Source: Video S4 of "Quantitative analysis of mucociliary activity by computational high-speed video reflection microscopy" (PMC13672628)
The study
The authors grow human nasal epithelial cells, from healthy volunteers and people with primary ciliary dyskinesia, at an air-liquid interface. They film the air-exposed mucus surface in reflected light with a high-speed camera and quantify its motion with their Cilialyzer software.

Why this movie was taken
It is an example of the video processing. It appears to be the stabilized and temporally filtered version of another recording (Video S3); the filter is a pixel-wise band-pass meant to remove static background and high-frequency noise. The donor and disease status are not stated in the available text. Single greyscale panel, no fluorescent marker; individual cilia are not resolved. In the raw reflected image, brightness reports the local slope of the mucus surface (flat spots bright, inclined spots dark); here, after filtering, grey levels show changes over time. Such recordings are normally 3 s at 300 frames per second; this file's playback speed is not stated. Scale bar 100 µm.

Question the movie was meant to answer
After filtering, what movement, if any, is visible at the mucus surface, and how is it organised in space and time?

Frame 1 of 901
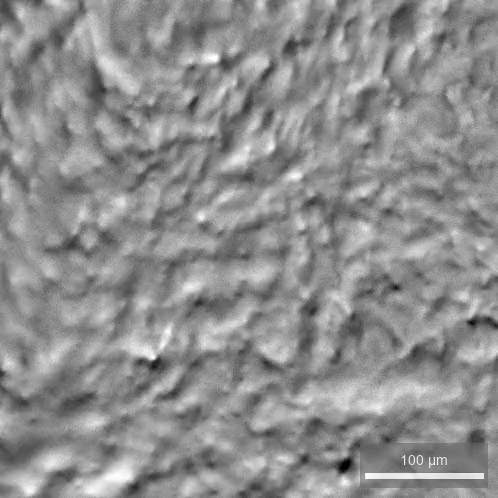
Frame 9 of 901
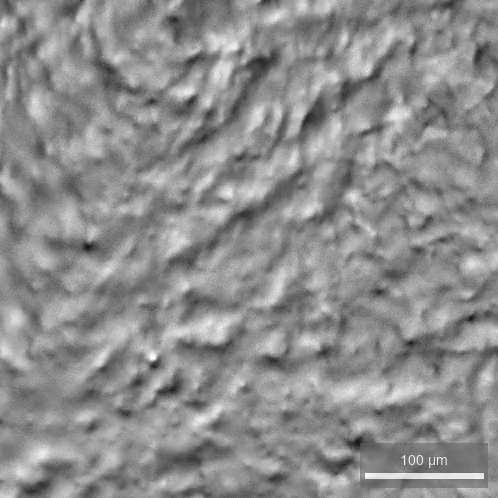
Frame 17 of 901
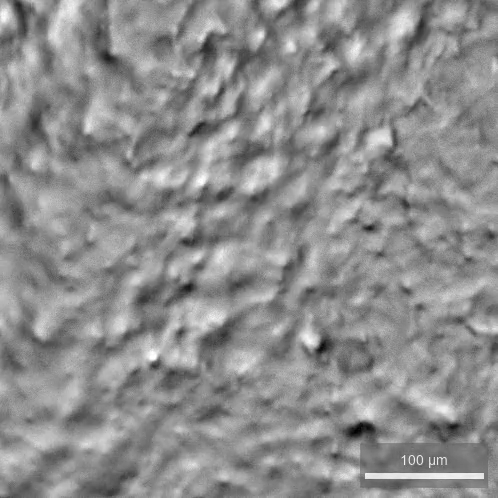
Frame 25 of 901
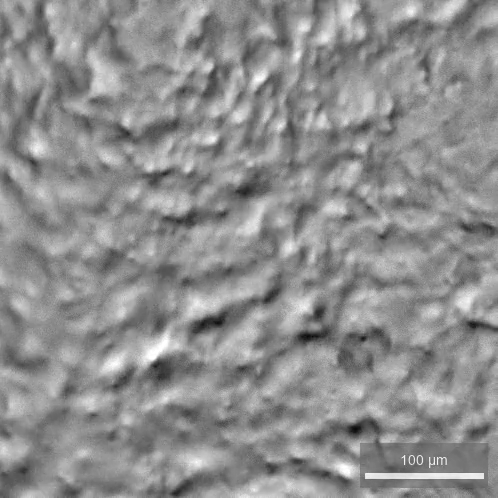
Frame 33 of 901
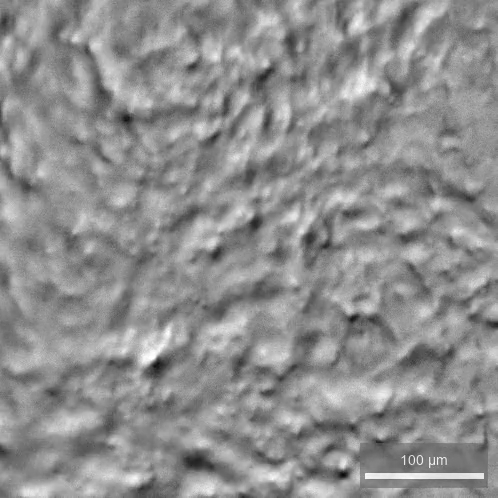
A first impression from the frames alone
Wavefronts may break repeatedly along one fixed seam between two wave domains. Short steep dark marks or vertical chains recur close to the same strip in many sampled frames (about 1, 52, 206, 283, 309, 438, 541, 637 and 849). Oblique central troughs tend to end or turn there, and the relief beyond it is finer and oriented differently. The notes describe regional orientation and brief wavefronts, but no lasting boundary. A fixed seam could be a border between cell patches with different beat axes, a phase-slip line between groups at slightly different rates, or a step in mucus thickness. If so, fronts would break at set places instead of randomly. I judged the alignment by eye from sparse frames.

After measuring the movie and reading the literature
Fixed ripple-direction strip; no wave-breaking seam shown
In one 901-frame movie, a narrow strip of rippling mucus surface keeps its own steeper relief in place while a surface mark nearby drifts, but waves were not shown to break along it.

Beating cilia ripple the mucus above them. The first reader saw short steep marks recurring just right of centre and proposed that travelling wavefronts break along a fixed seam. The breaking came out against the claim, so I say that first. Phase singularities, which mark broken fronts, are denser in the strip than on both sides in only 2 of 9 windows at y 150-300 and 4 of 9 at y 300-420. At the reader's frames it is 3 of 8, against a quarter of all frames, too few to decide. Coherence across the strip is as good as to its left, and at y 150-300 mean wave direction and frequency run through it without a step.

This test has limits. It finds an implanted half-cycle lag or full decorrelation, but not lags up to about a quarter cycle. One result favours a border: at y 300-420 singularity density rises by 0.48 at x 300, the largest step scanned, while at y 150-300 the step is only 0.02. The right side may be a more disordered region, though singularities also follow weak signal (r -0.49).

What is seen is a steep-relief strip at x 285-335, y 150-300, in 9 of 9 windows of one field. It is the strongest such strip there, though no corrected significance was computed. It is in the raw recording too (r 0.995). It strengthens in the beat-frequency band. A surface landmark drifts 32 px upward, but the relief maps move by 2.1 px or less, so the pattern is probably not carried by the drifting surface. It looks like a tongue of the steep region above. Mean wave direction turns gradually and further right, at about x 360-420.

Cause is untested. Local cell orientation or mucus thickness would each fit; neither is visible, and 3 s is short. There is no independent repeat: S3 is the same field, S2 has stable patches but no such strip, and S5 cannot be tested.

The nearest known report is the source paper itself, which describes a patchwork of coordination and lists beat direction and mucus height among its causes. It also says that correlation at a place changes as mucus passes, which speaks against a purely fixed structure. Its supplement shows no local-direction map, and its figure images were not available. What remains new is one stationary strip in one movie.

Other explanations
1. Fixed phase-slip seam along the strip, about 6%. For: sharp defect step at x 300, y 300-420 (+0.48); defect places recur (split-half r 0.42, high-passed 0.33). Against: strip exceeds both flanks in 2 of 9 and 4 of 9 windows; coherence does not dip; no frequency step at y 150-300. Lags up to about a quarter cycle would be missed.
2. Border between a more ordered left and a more disordered right side, about 30%, can coexist with the best explanation. For: the step above, and higher defects on the right in both bands. Against: at y 150-300 the step at x 300 is 0.02 and right exceeds strip in 7 of 9 windows; at y 300-420 in only 4 of 9. Defects also track low amplitude (r -0.49), so weak signal may make the difference.
3. Border of beat axes at x about 310, about 5%. Against: mean wave direction is flat there at y 150-300 and turns at about x 360-420; at y 300-420 it goes 70, 59, 64, 68 degrees over x 280-340, a small change. Beat axis is not visible.
4. Local mucus thickness or slope, about 20%, overlapping. For: uneven S3 brightness and a longer wavelength in the strip, 83-99 against 66-75 px beyond. Against: stationary while the landmark drifts. No height data.
5. Processing artefact, about 3%: the independently filtered S3 gives the same map; no special column.
6. Chance selection of one strip among many, about 10% for its being unusual: it is the field maximum, no corrected significance was computed.

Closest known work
Nearest: PMC13672628 (opened), the source: patchwork of local coordination and wave direction in this same kind of recording. Left as new: only that one narrow strip keeps its position for the movie while a landmark drifts.
PMC9940908 (opened, passages): zebrafish nose cilia with local synchronisation domains and stable wave directions; same idea of stable local order, different tissue and direct cilia imaging.
PMC5799192 (opened, passages): human bronchial cultures with ciliary domains of ordered beat direction from tens of microns up; no phase test at borders.
PMC7242329 (opened, passages): 10-20 um patches of common beat direction; smaller than this strip (about 42 um).
PMC8827335 (opened, passages): tracheal mucus reflection; disordered waves, correlation lost within a wavelength; no fixed strip.
PMC6994478 (opened, passages): simulated 'defects' only.
PMC4528573 (abstract only): periodic phase defects in Volvox.

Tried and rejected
Line of breaks on the strip: strip above both flanks in 2 of 9 and 4 of 9 windows. Coherence dip: none. Extra defects at the named frames: 3 of 8, inconclusive. Opposed left-right motion meeting there: horizontal phase gradient is positive at x 260-365 for y 220-300. Compression column: none. Fine streaks from harmonics as the cause: rejected, anisotropy is strongest in the beat band. My first draft said there is no border at all and treated the seam test as general; a check narrows both. Tests not possible here: mucus height, cilia or basal-foot orientation, longer recording. Not done: corrected significance for the strip, tests in S1, S6, S7. A check failed on memory, redone in a check. Every second frame was used.

